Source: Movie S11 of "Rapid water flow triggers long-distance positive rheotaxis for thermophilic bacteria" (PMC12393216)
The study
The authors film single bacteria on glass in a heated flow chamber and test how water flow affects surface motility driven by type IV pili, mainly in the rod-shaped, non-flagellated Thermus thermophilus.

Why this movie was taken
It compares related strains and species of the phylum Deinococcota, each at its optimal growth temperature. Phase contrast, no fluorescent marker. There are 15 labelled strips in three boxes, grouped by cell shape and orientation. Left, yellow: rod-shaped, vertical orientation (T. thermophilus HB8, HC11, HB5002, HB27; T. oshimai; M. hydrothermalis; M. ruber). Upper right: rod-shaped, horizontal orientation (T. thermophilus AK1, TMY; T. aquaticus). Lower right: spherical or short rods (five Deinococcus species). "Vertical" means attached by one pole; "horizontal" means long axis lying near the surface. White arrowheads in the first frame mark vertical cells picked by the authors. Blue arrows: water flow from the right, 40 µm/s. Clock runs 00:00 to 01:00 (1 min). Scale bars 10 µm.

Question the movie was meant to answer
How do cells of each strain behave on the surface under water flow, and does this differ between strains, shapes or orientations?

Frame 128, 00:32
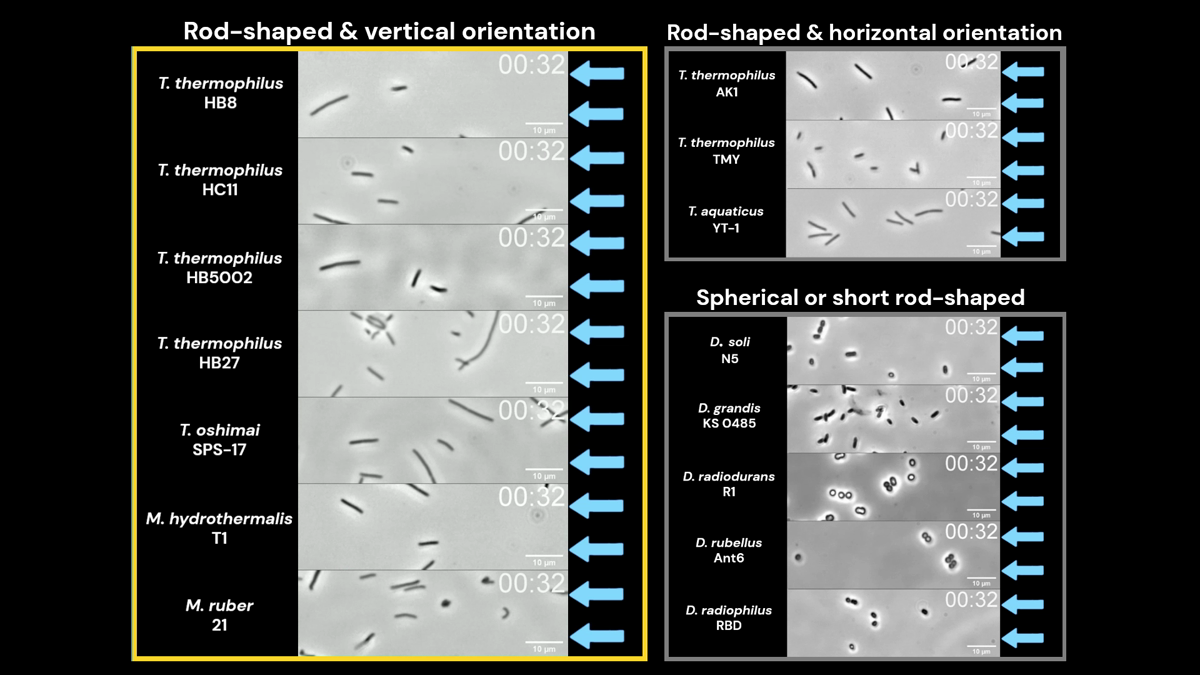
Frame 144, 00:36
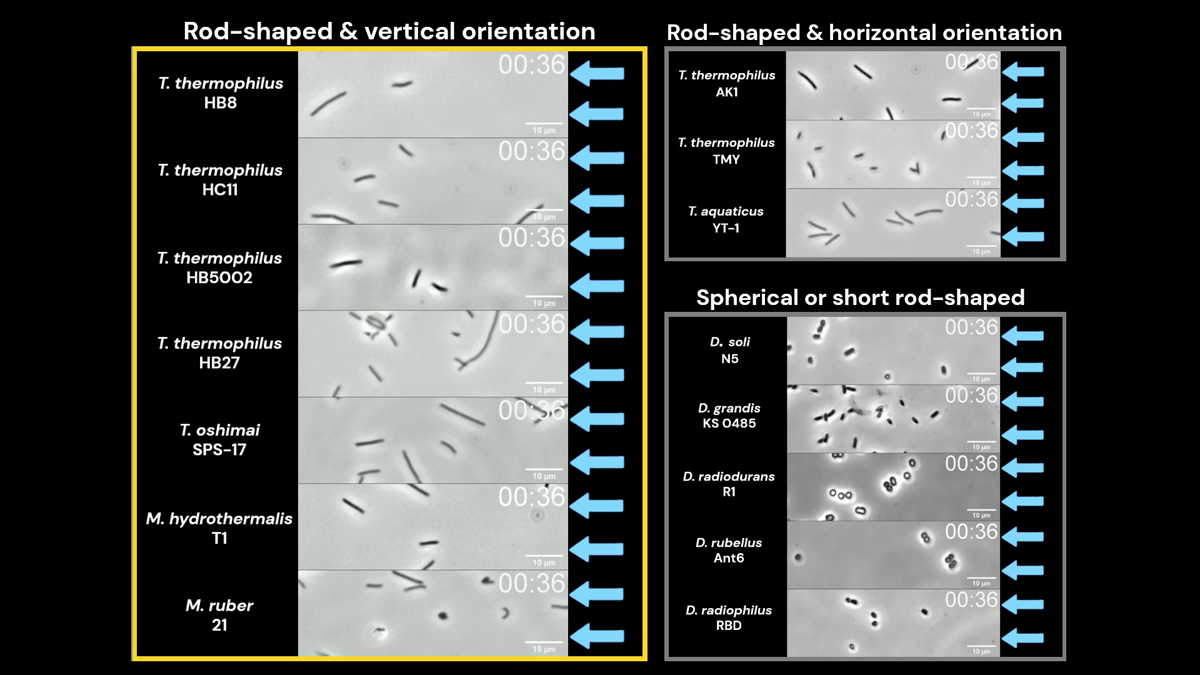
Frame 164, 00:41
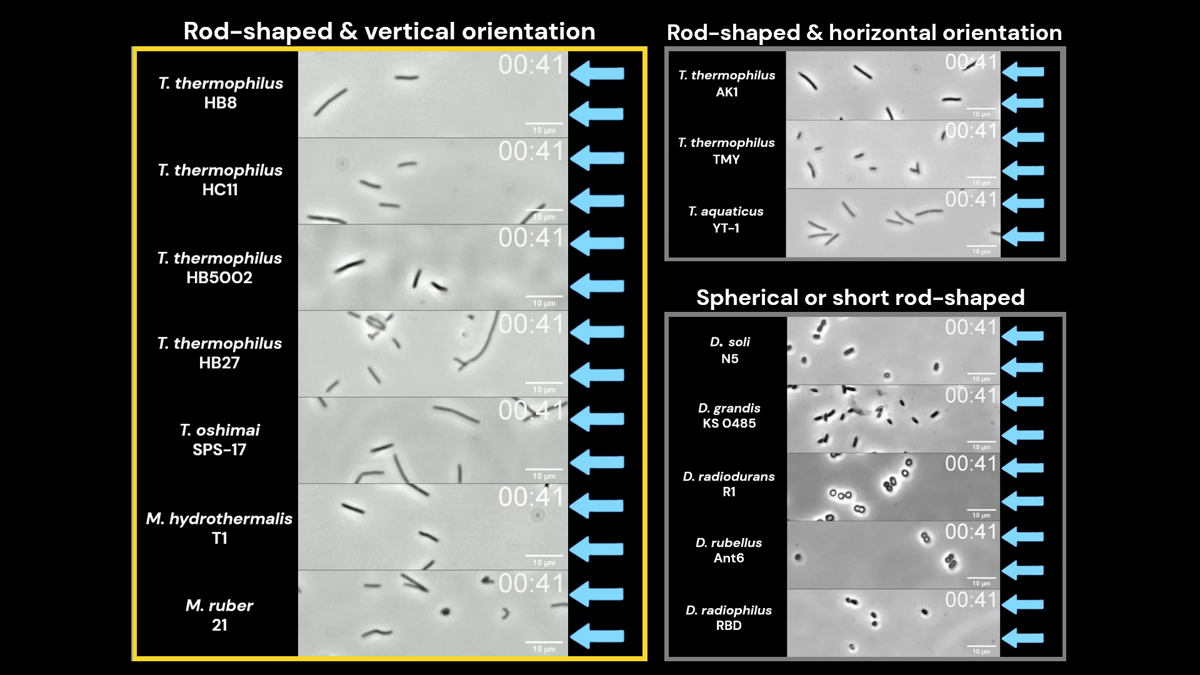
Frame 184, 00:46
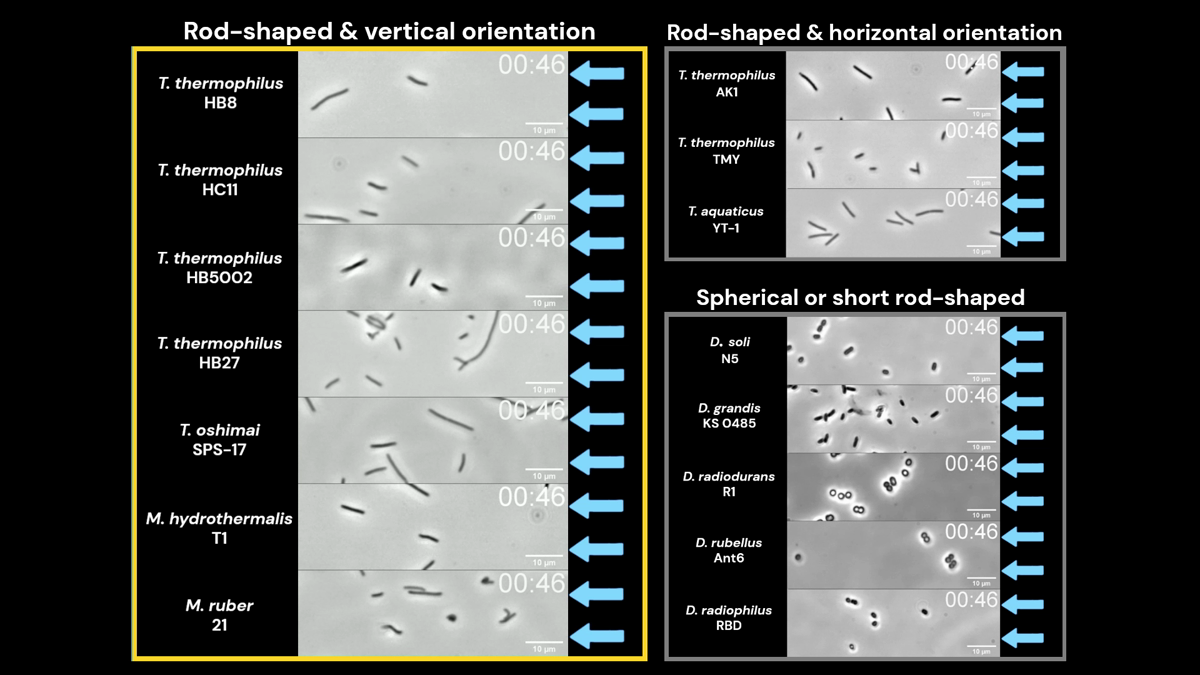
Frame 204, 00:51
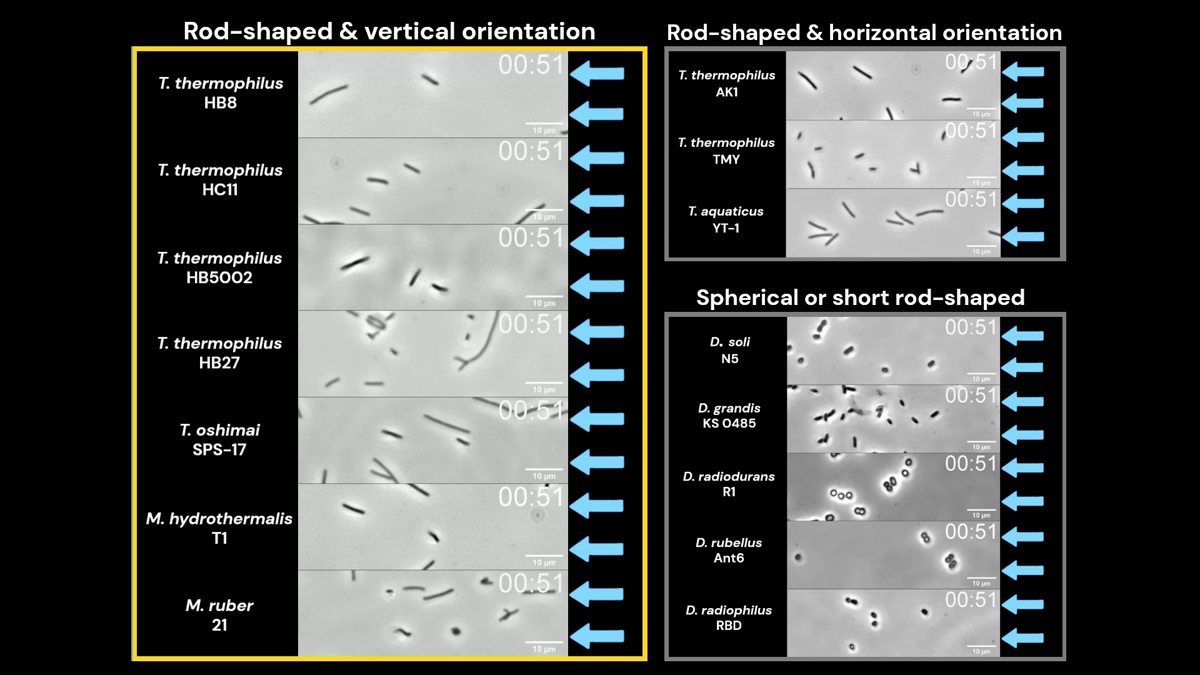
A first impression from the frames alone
Long rods climb while their bodies are laid out at near full length. Seen: the long M. ruber rod stays dark, straight and near full projected length in most sampled frames while it gains well over 10 µm upstream, sliding past a shorter rod that stays put. HB8 also makes much of its gain laid out. Inference: the vertical label may describe how a cell is anchored, not the posture in which it travels. A free trailing body with a pulling upstream pole could suffice, so the failure of horizontal strains may come from side-wall adhesion or pilus placement, not from lying low.

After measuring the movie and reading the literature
Pole-held bacteria can climb upstream while lying low
In one Meiothermus ruber cell, and in several related rods, upstream movement against water flow continues while the body lies at near-full length, although most rods that stay laid out do not climb and other M. ruber cells climb mainly when tilted up.

Two things went untested. The pull at the pole and the contact of the tail with the glass cannot be seen in these images, and no movie tests why some strains fail to climb.

What is seen: one long M. ruber rod climbs while nearly flat. Between 48 and 60 s its tip gains 9.1 um and its centroid 8.7 um at a median length of 9.4 um, close to its longest, 10.0. All 12 steps at >=0.93 of 9.6 um are upstream by the tip, 11 of 12 by the centroid, carrying 45% of its gain. Only three of those steps are free of positions entered by eye. The neighbouring rod stays fixed. Earlier the same rod was visibly tilted and also climbed.

How general: of 14 climbing tracks, 10 gain upstream at >0.93 length; of the seven with five or more such steps, six do. Marked HB8 climbs equally fast long or short, 23.6 and 23.3 um/min. Over 13 tracks projected length does not predict speed (rho -0.02). In S5, three of three upstream HB8 tracks also move in long-length windows.

What speaks against it: the other M. ruber tracks climb mainly foreshortened, and only one of five gains at >0.93 length. Among 20 S11 tracks that stay near full length, two climb faster than 4 um/min, three go downstream and the rest barely move; in S5 one of four climbs. Of the other rods over 9 um, one climbs slowly and three go downstream. So 'long rods climb laid out' is too wide. 'Faster when flat', suggested by this rod, failed a fair test (p=0.14). S2 points weakly the other way.

The likely cause is a held upstream pole with a free tail laid down by flow. The tail of the long rod swings more than its tip, but this measure fails elsewhere: M. hydrothermalis swings strongly and hardly moves. A true horizontal twitcher going upstream is not excluded.

The paper already holds the core. It defines 'vertical' as one-pole attachment, describes tilting by flow, and Fig 3A shows a laid-out cell with pili at its upstream pole. Yet its text also calls vertical cells perpendicular to the glass. I found no plot of speed against tilt. A P. aeruginosa model also has low rods crawling upstream.

Side-wall adhesion in AK1, TMY and T. aquaticus remains a guess: nine of nine tracked rods are immobile, which inactive pili would also give. Interference microscopy of the tail gap with pilus staining would decide.

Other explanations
1. Climbing only in upright or foreshortened intervals. Against: long rod 12/12 steps; 6 of 7 tracks. For: other M. ruber tracks, 1 of 5 gains at >0.93. As a rule for all cells about 0.05; as a tendency in short M. ruber cells about 0.4.
2. Drift, duplicate frames, or tip shift from tilting. Against: fixed neighbour, de-duplicated sampling, tip and centroid both advance (9.1 and 8.7 um). About 0.03.
3. The long rod is a true horizontal twitcher that happens to go upstream. For: near-flat, ends equal in 7 of 10 frames; Fig 1F shows some horizontal cells with upstream displacement; horizontal HB8 cells also carry more pili at the leading pole. Against: its tail swings more than its tip, but that measure is a poor classifier. About 0.2; needs tail-to-glass distance.
4. Low posture itself prevents climbing. For: 2 of 20 flat tracks climb faster than 4 um/min, 1 of 4 in S5. Against: the long M. ruber rod, HC11 and T. oshimai tracks. Strict form about 0.05; as a partial handicap, through contact with glass, about 0.35.
5. Pilus placement or number rather than adhesion stops AK1, TMY, T. aquaticus. Untested. About 0.3.

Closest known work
PMC12393216 (source, opened): nearest. Same polar hold and flow-tilted body, shown for HB8 in Fig 3A. Left as new: counts of climbing at near-full length, and one M. ruber rod followed from tilted to nearly flat.
PMC12024867 (same group's review, opened): same model, axis 'in parallel to the direction of water flow'; no tilt-speed data; gives ecology, not adhesion, for AK1's lack of rheotaxis.
PMC6787227 (CFD-DEM model for P. aeruginosa, opened by passages): rods with pili at one pole are flipped by drag and twitch upstream; upright ones are trapped until they return to a horizontal crawl. Same idea that a low body suffices; a model, another species. It cites Shen et al. on upstream twitching, which my search did not return and I did not open.
PMC10519157 (abstract only): pilus polarity in P. aeruginosa, no flow posture.

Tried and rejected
- 'Faster when flat' in the long rod: rho 0.80 with 3-s windows shrinks to 0.37, p=0.14 with a circular-shift test. Rejected. Two other M. ruber tracks had rho 0.86 and 0.76, others -0.19 and -0.24.
- Tail/tip swing as a mark of climbing: rejected, see M. hydrothermalis 8.3-8.7 and HC11 1.3-1.6.
- Some flat-step means are negative in climbing tracks: M. ruber -4.1, one HC11 -5.0, one S5 -28.2 um/min; the last two have few steps (7 each) and large leading-tip sideways steps, so tip swaps are likely.
- S2: 12 tracks linked; upstream cells 15.1 um/min at >0.93 length against 22.7 at 0.85-0.93, rho -0.29, p 0.02 with pooled windows. This goes against the reading but is uncorrected for field motion.
- Strip drift by phase correlation locked on moving cells; stationary cells used instead.
- Automatic outline of the long rod failed where the rods overlap; positions there are by eye.
- Positive control for length: a small M. ruber cell turns from an end-on ring to a full rod and back; the measure falls to 0.29-0.30.
- S5 pilT1-mutant cells change projected length yet stay within about 1.3 um/min under flow: tilting without retraction does not climb.

